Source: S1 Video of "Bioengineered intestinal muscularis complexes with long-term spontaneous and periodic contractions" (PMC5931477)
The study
The authors develop a serum-free medium for culturing cells isolated from the muscle layers of mouse and human intestine, and compare the cultures with intact muscle tissue using video microscopy, staining, gene expression and drugs.

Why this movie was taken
It shows the native tissue used as the reference for the cultured cells. A strip of intestinal muscle (stripped from the gut by forceps, containing longitudinal and circular layers) from a 5-day-old non-GFP mouse was kept for 6 hours in DMEM with antibiotic-antimycotic at 37°C, then filmed at room temperature (22 to 25°C). No drug or stimulus is described. Single panel, black-and-white transmitted light (phase contrast according to the methods for non-GFP samples), no fluorescent marker; the authors measure brightness changes in selected regions. The black arrow was added by the authors and marks the spot they measured. Magnification 40x, a field of about 3.7 mm² according to the methods; no scale bar or clock. Played in real time; the file has many repeated frames.

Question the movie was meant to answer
Does an isolated muscle strip move without stimulation, and if so, where and with what timing?

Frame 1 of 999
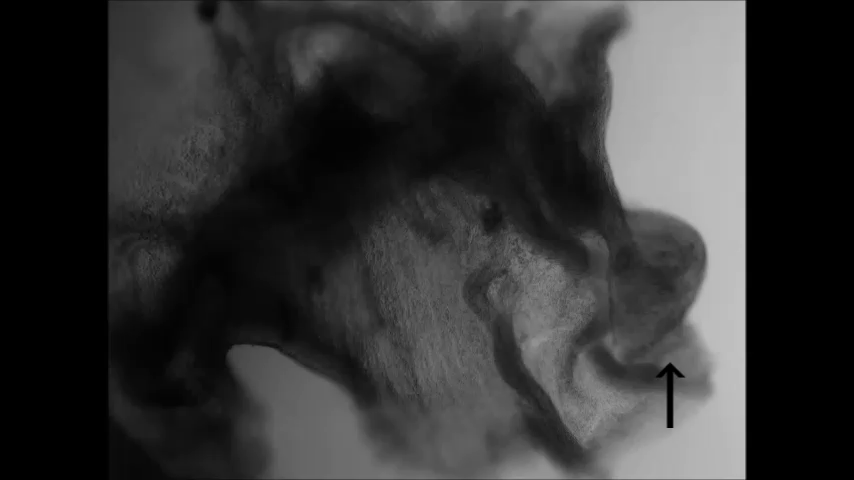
This is a strip of neonatal mouse gut wall reduced to its muscle coat, cut off from the brain, the blood supply and most of the mucosa, but keeping its own control circuits. In such tissue, longitudinal and circular smooth muscle cells lie in two crossed layers, with the enteric neurons of the myenteric plexus and interstitial cells of Cajal (ICC) between them. From other work, ICC release stored calcium in rhythm, open the chloride channel Ano1 and depolarise. Gap junctions pass this slow wave to the muscle, where L-type channels admit calcium and myosin light chain kinase switches on contraction. Enteric neurons adjust how strongly each wave is answered.

With no drug or stimulus, any rhythmic movement would have to arise within the strip, though movement alone could not separate ICC from neural or muscle drive. Room temperature should slow the rhythm.

The strip is curled and folded, blocking light where layers pile up. Where it is thin, fine parallel streaks probably mark aligned muscle bundles. A rounded lobe and a thin flap beside the authors' arrow project into the medium, where they are free to move. One frame cannot show whether the muscle is relaxed, in steady tone or mid-contraction; this is the baseline.

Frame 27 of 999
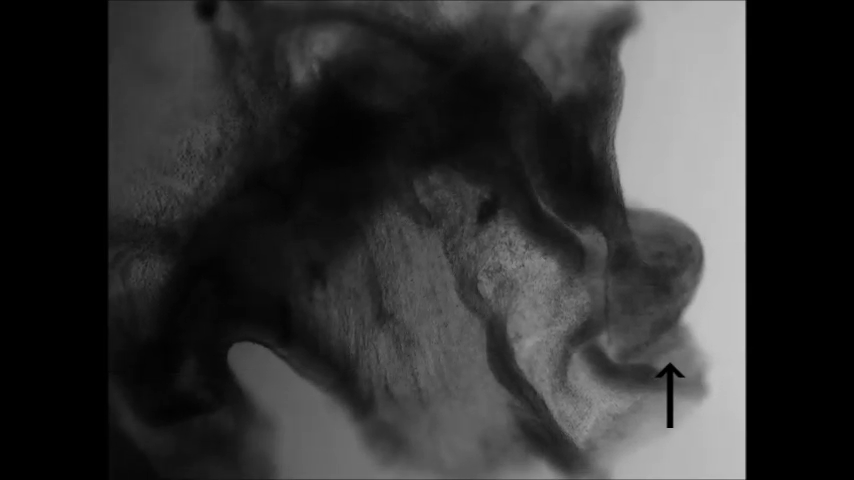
The strip is moving by itself. Different parts shift in different directions while the blunt end of the notch stays almost in place, so the muscle is generating or releasing force; drift of the whole strip would carry everything together. The free upper wall swings out into the medium, while the rounded lobe and the flap by the arrow draw slightly inward. The striated sheet begins to slide lengthwise toward the thick folded wall at its end, and the notch edge beside it sinks the other way. The curled fold next to the sheet straightens and slides over toward it, and a narrow gap opens between two thick folds above the lobe. The free wall moves steadily from the start, whereas the fold, lobe and flap move mainly in the second half.

Such smooth, slow displacement fits smooth muscle, whose myosin cycles slowly, with many coupled cells acting together. The sheet's slide is probably a pull from shortening in the thick wall or in its own bundles, with the flap partly towed along. Relaxation from an earlier contraction would also fit, and a single movement says nothing yet about rhythm or whether ICC started it.

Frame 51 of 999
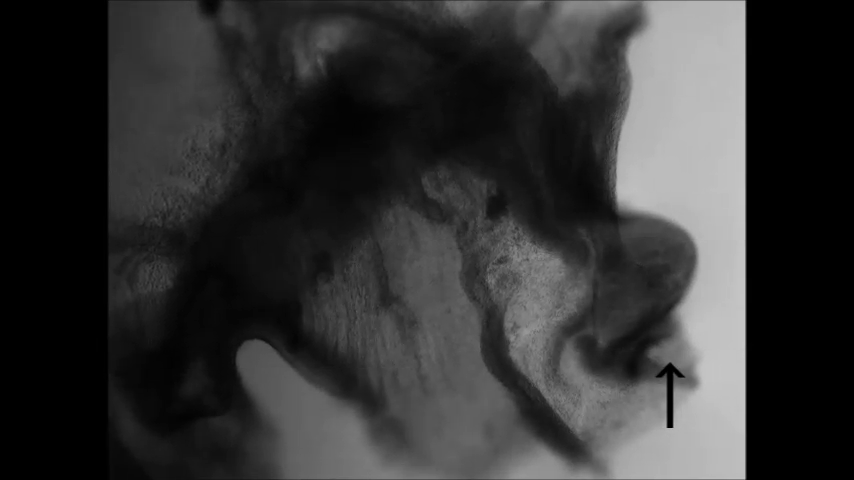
The muscle around the flap and lobe is now probably contracting, and the wall gathers inward there. The flap's tip retracts toward the lobe. The long fold at its base shortens and bunches into a dense crease just beside the arrow, while the lobe draws in and the gap between the folds above it closes. The striated sheet meanwhile completes its lengthwise slide toward the thick folded wall, so at this moment the two regions are drawn in almost together. The notch edge on the far side shifts slightly toward the flap, so tissue converges from two sides, which whole-strip drift would not produce.

The crease deepens mainly over about a dozen frames in the middle of the interval, then changes little, as if shortening is nearing its peak. Closure of the gap reverses the earlier opening, so that opening may have been relaxation or passive stretch before this pull. Calcium entry and myosin phosphorylation in coupled muscle cells probably drive it, though the trigger, ICC or otherwise, remains unseen. Brightness at the arrow reports folding and thickness as tissue moves past, so it tracks motion without measuring force or calcium. Repetition is still needed to show rhythm.

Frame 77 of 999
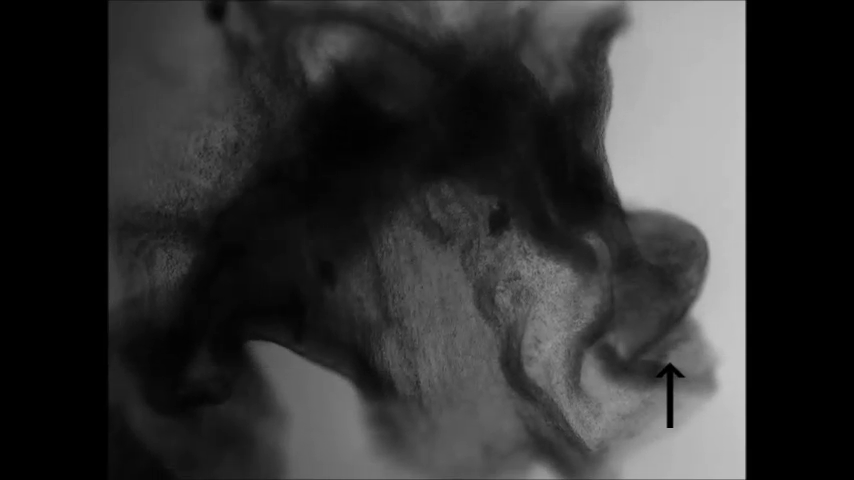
The muscle beside the arrow is probably relaxing while the thick wall above it shortens, so the strip is not contracting as one unit. The dense crease at the flap's base loosens and spreads into a longer, fainter fold, and the flap and lobe move back out into the medium steadily through the interval. The striated sheet slides back to its starting position and the adjoining thin sheets travel outward with the flap, so part of the flap's outward movement is towing. The unfolding of the crease is the better sign of local release.

The free upper wall pulls inward as tissue on the far side moves toward it. This convergence across the central wall, amounting to several per cent of its span, suggests a contraction there, and the notch edge is dragged along and flattens.

Locally, relaxation would mean calcium is removed and myosin phosphatase overtakes the kinase. The offset between regions could reflect a spreading slow wave, separate pacemakers or mechanical coupling. The crease has now formed and loosened, but a second cycle is needed to establish rhythm.

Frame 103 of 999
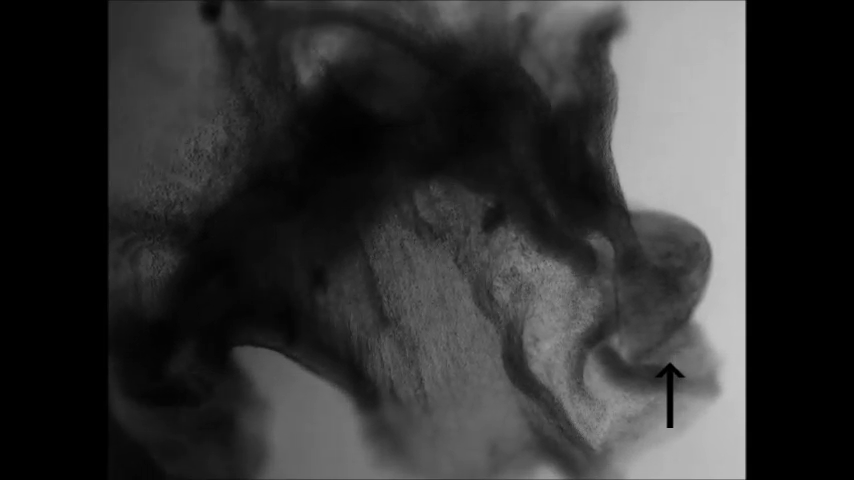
The central wall is probably relaxing, so the shortening inferred there earlier looks like a brief contraction that is now reversing. Tissue on its two sides moves apart: the free upper wall swings back out into the medium, while the notch edge, the neighbouring dark wall and the adjoining part of the striated sheet shift the opposite way. The notch rim becomes rounded again, and more of the muscle streaks beside it come into view as the folded wall spreads. The movement is gradual and somewhat greater late in the interval, as expected when myosin is dephosphorylated and elastic tissue recoils. Shortening farther out, beyond the notch, could also pull the wall this way.

Beside the arrow, the flap and lobe move out only slightly and the crease stays loose, so the local muscle seems near rest while the central wall lengthens. The relaxation has therefore come later centrally than at the flap, which supports a regional offset but does not identify a pacemaker. The arrow region has not yet contracted a second time.

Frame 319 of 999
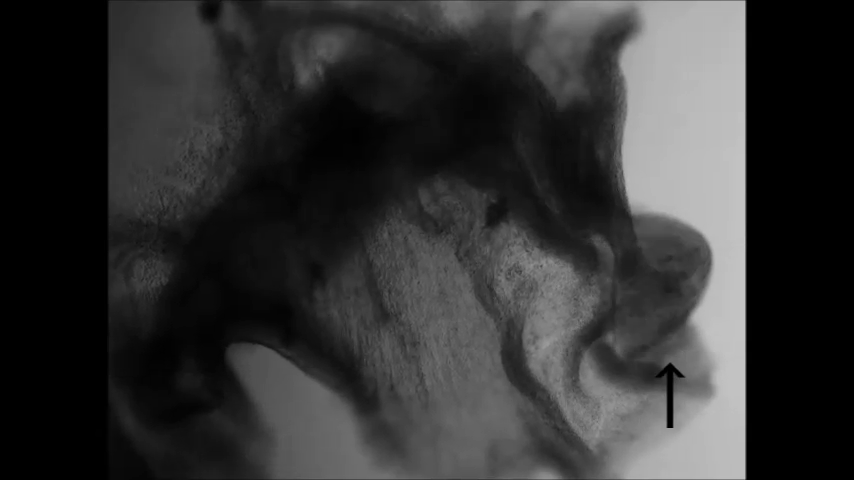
The muscle beside the arrow contracts and relaxes twice more without any stimulus, so the movement is now clearly rhythmic. Each time, the crease at the flap's base forms in the same place and the gap above the lobe closes; then the crease loosens, the gap reopens and the flap spreads outward. The crease is densest near frames 153 and 249, so with the first contraction the intervals are about 100 and 96 frames, and a further contraction is just beginning now. The crease forms in about 14 frames, stays dense for about 16, loosens in about 15 and then rests for roughly 50. Shortening and release are thus similarly quick, and the long pause fits a brief calcium entry repeated by a timed trigger, with calcium removal and myosin dephosphorylation soon after each one.

The striated sheet slides toward the thick wall at nearly the same moment as each crease, and the central wall narrows some 30 to 40 frames later, as in the first cycle.

Such regularity, with no loss of strength, suggests a pacemaker within the strip. ICC slow waves are the likeliest source, but neural or muscle drive remains possible.

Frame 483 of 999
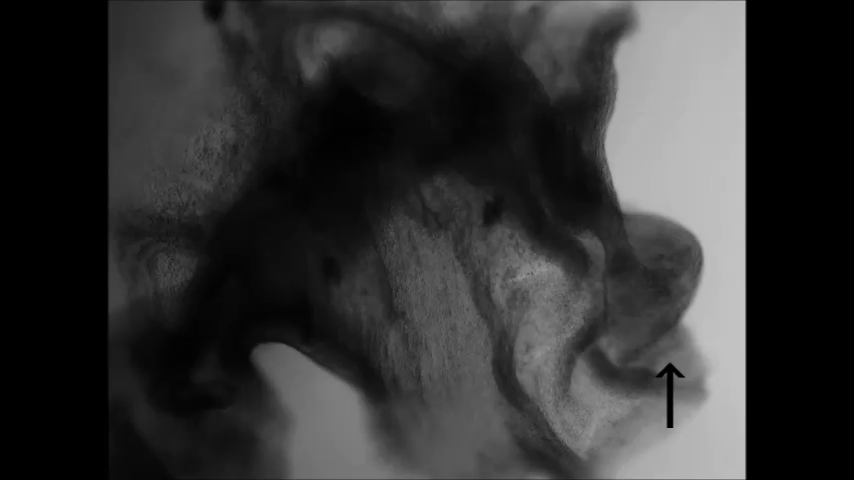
The strip keeps its rhythm, but its regions are not keeping step. The muscle by the arrow contracts twice, with the crease densest near frames 343 and 437, 94 frames apart. Each time the basal fold bunches into the same crease, the gap above the lobe closes, and both reverse before a long pause. The crease is, if anything, slightly denser than before, suggesting that calcium cycling and energy supply are holding up.

The striated sheet, which earlier slid toward the thick wall together with the crease, now does so about 16 and then 24 frames after it. The central narrowing also slips later, to more than 40 frames after the crease, and it is near its tightest now. In both cycles the lobe and flap stay drawn in, or draw in further, after the crease has passed its peak, so their position is partly set by towing from the sheet.

A lag that lengthens from cycle to cycle is unlike one slow wave travelling a fixed path. It fits two regions with slightly different natural rates, coupled too weakly to lock; a conducting wave that is slowing is less likely but possible. Motion cannot tell whether ICC, nerves or muscle set either rate.

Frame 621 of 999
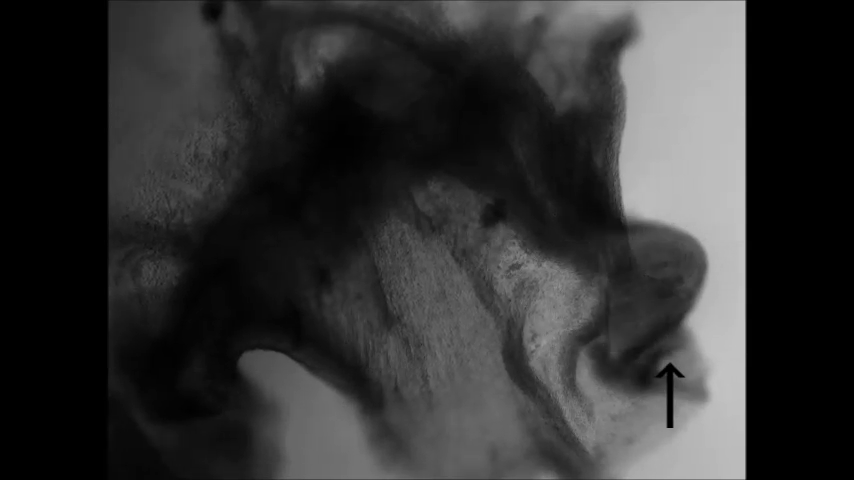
The strip is still pacing itself: the muscle beside the arrow completes another contraction, with the crease densest near frame 539, and is now well into the next, close to 100 frames later. The basal fold bunches into the same crease, which loosens about as quickly as it formed, and then rests. The crease is somewhat larger than in the first cycles, so the response shows no fatigue.

The striated sheet again slides toward the thick wall after the crease, by about 24 frames, and the central wall is narrowest about 50 frames after it, midway between two flap contractions. In the first cycle these two events came with the crease and about 28 frames behind it. The centre has now widened again, with the free upper wall swung outward, just as the flap tightens.

The flap keeps its own even interval while the rest of the strip falls behind, which argues against the flap being triggered by stretch from its neighbours and against a rigidly phase-locked pair of pacemakers. Two weakly coupled pacemaker regions remain the likeliest explanation. Closure of the gap above the lobe accompanies the crease every time, so it probably belongs to the flap's contraction.

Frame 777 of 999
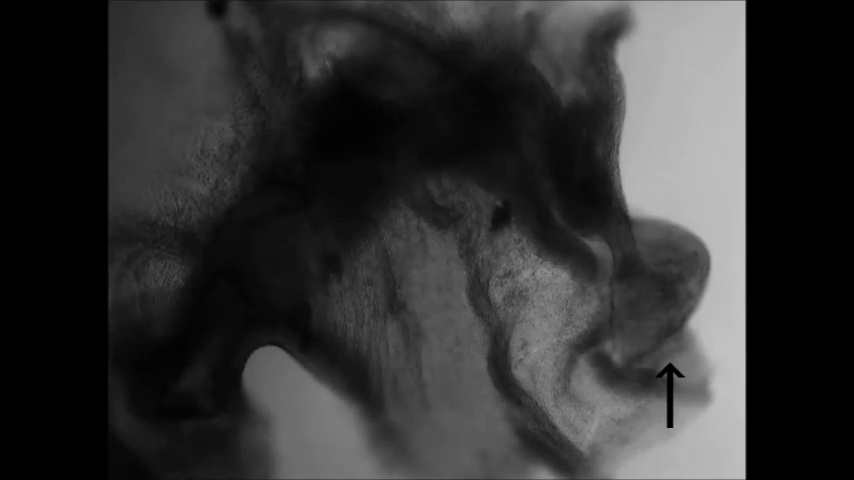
The strip keeps pacing itself at an unchanged rate. The contraction under way at the last note reaches its peak near frame 635 and another follows near 733, 98 frames later, with a basal crease at least as large as before. The crease is now loose and the flap is moving outward, while the central wall is narrowing but has not yet reached its tightest.

The striated sheet slides toward the thick wall about 26 to 28 frames after each crease, and the central narrowing follows the first of them by about 55 frames. That is twice the lag of the opening cycle, when the sheet moved with the crease. The order has therefore become ambiguous, since a central contraction lying midway between two flap contractions can be read as late or as early. A fixed, conducted sequence does not explain this; two regions with slightly different periods do.

The gap above the lobe still closes with each crease although the centre's timing has shifted, so its closure is better read as part of the flap's contraction than as passive sliding of the central folds. Most of the crease loosens within about 20 frames, little longer than it takes to form.

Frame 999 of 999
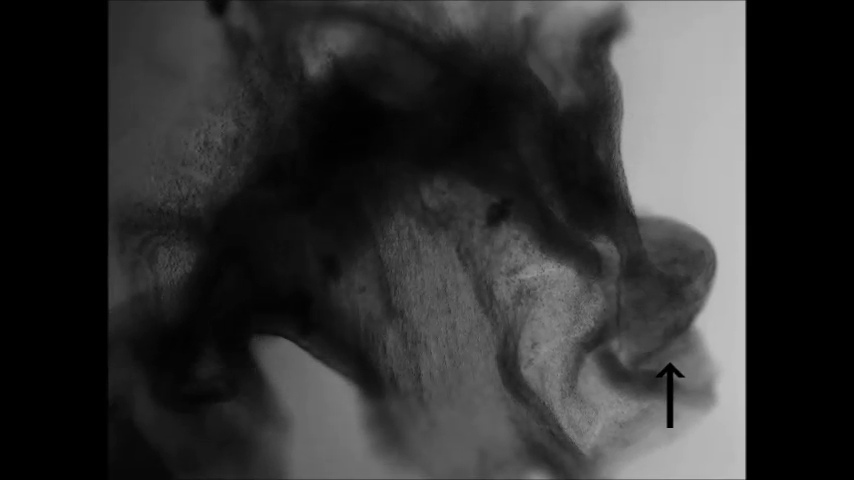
The strip is still pacing itself when the movie ends, without stimulation. The muscle beside the arrow contracts twice more, with the crease densest near frames 829 and 931. In the last contraction the fold bunches within about 20 frames, stays dense for about 20 and loosens over the next 20. The ninth crease is a little smaller than its neighbours, but the last is among the largest, so contractile shortening shows no lasting decline. The crease now rests loose and the flap is moving outward.

The striated sheet slides toward the thick wall 36 to 40 frames after each crease, having moved with it at the start. Near frame 869 the flap and lobe are drawn in farthest while the crease is already open, which shows that the sheet can tow the flap without local bunching. The notch and central wall are narrowed now, nearly 70 frames after the last crease, against about 28 in the first cycle.

The flap has therefore run ahead of the rest of the strip by roughly 40 frames, nearly half a cycle, over ten contractions. The crease kept forming evenly at every phase of its neighbour's movement, so its trigger is probably local. Loosely coupled pacemaker regions, most likely ICC networks, fit best, but motion alone cannot identify the cell.

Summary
The strip behaves as a self-paced contractile sheet with at least two rhythms. From other work, interstitial cells of Cajal (ICC) generate slow waves that depend on Ano1 and depolarise smooth muscle, where calcium entry starts contraction [PMC7093646]; none of these steps is visible here. After the baseline, regions move in different directions by frame 27. By frame 51 the flap beside the arrow has bunched its basal fold, and by 77 it is loosening. Ten such contractions occur, with the crease densest near frames 53, 153, 249, 343, 437, 539, 635, 733, 829 and 931, 94 to 102 frames apart (mean about 98). Each forms in about 12 to 16 frames, loosens in about 15 to 20 and is followed by a pause. The dense crease is about a quarter larger at the end than at the start, so contraction does not decline, though folding is not force. The striated sheet, with the notch and central wall, cycles more slowly, about every 102 to 103 frames. It begins in step with the crease and ends about 36 to 40 frames behind.

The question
The movie answers yes: the strip moves repeatedly with no described stimulus, at the arrowed flap, the striated sheet, the free wall and the lobe. If the file plays at 30 frames per second, as the running times of the companion strip movies imply, the flap contracts about every 3.3 s (18 per minute) and the sheet about every 3.4 s. Other untreated strips of this study, allowing for their doubled speed, cycle about every 3.0 to 3.1 s. Adult mouse intestine contracts at about 37 per minute in another preparation [PMC7817771]; cooling would slow it, but age and region also differ. Motion here cannot name the pacemaker. In companion strips the rhythm persists in 10 and 400 µM tetrodotoxin, slowed to about 3.8 and 4.0 s, and movement is almost abolished by 300 µM niflumic acid. Together these favour an ICC or muscle rhythm that does not need nerve spikes, although niflumic acid is not specific for Ano1.

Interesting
1. The flap and the sheet drift apart by nearly half a cycle. Weak coupling between pacemaker regions is the likeliest cause, perhaps because stripping or folding damaged the ICC network. In mouse intestine, points of low coupling let neighbouring ICC regions desynchronise, with a slowly growing phase difference [PMC7494877]. A progressively slowing conducted wave is the main alternative. I am confident of the drift, less so of its cause. Calcium imaging of ICC across the strip, with gap junction block or with the regions cut apart, would separate these.

2. The crease re-forms at the same site and interval whatever its neighbour is doing, and the flap can be towed in without a crease. This favours a local trigger over a passive hinge pulled by the sheet, though muscle next to the crease could still fold it. Local calcium imaging under L-type channel block, then staining of muscle orientation and ICC, would help.

3. The free wall sits farther out, with smaller excursions, during about frames 220–335 and 780–920, while the crease cycles on. Slow changes in tone, neural input, overlap of the two rhythms or twisting of the strip could explain it. Confidence is low with two episodes. Longer tension recordings with and without tetrodotoxin would test it.

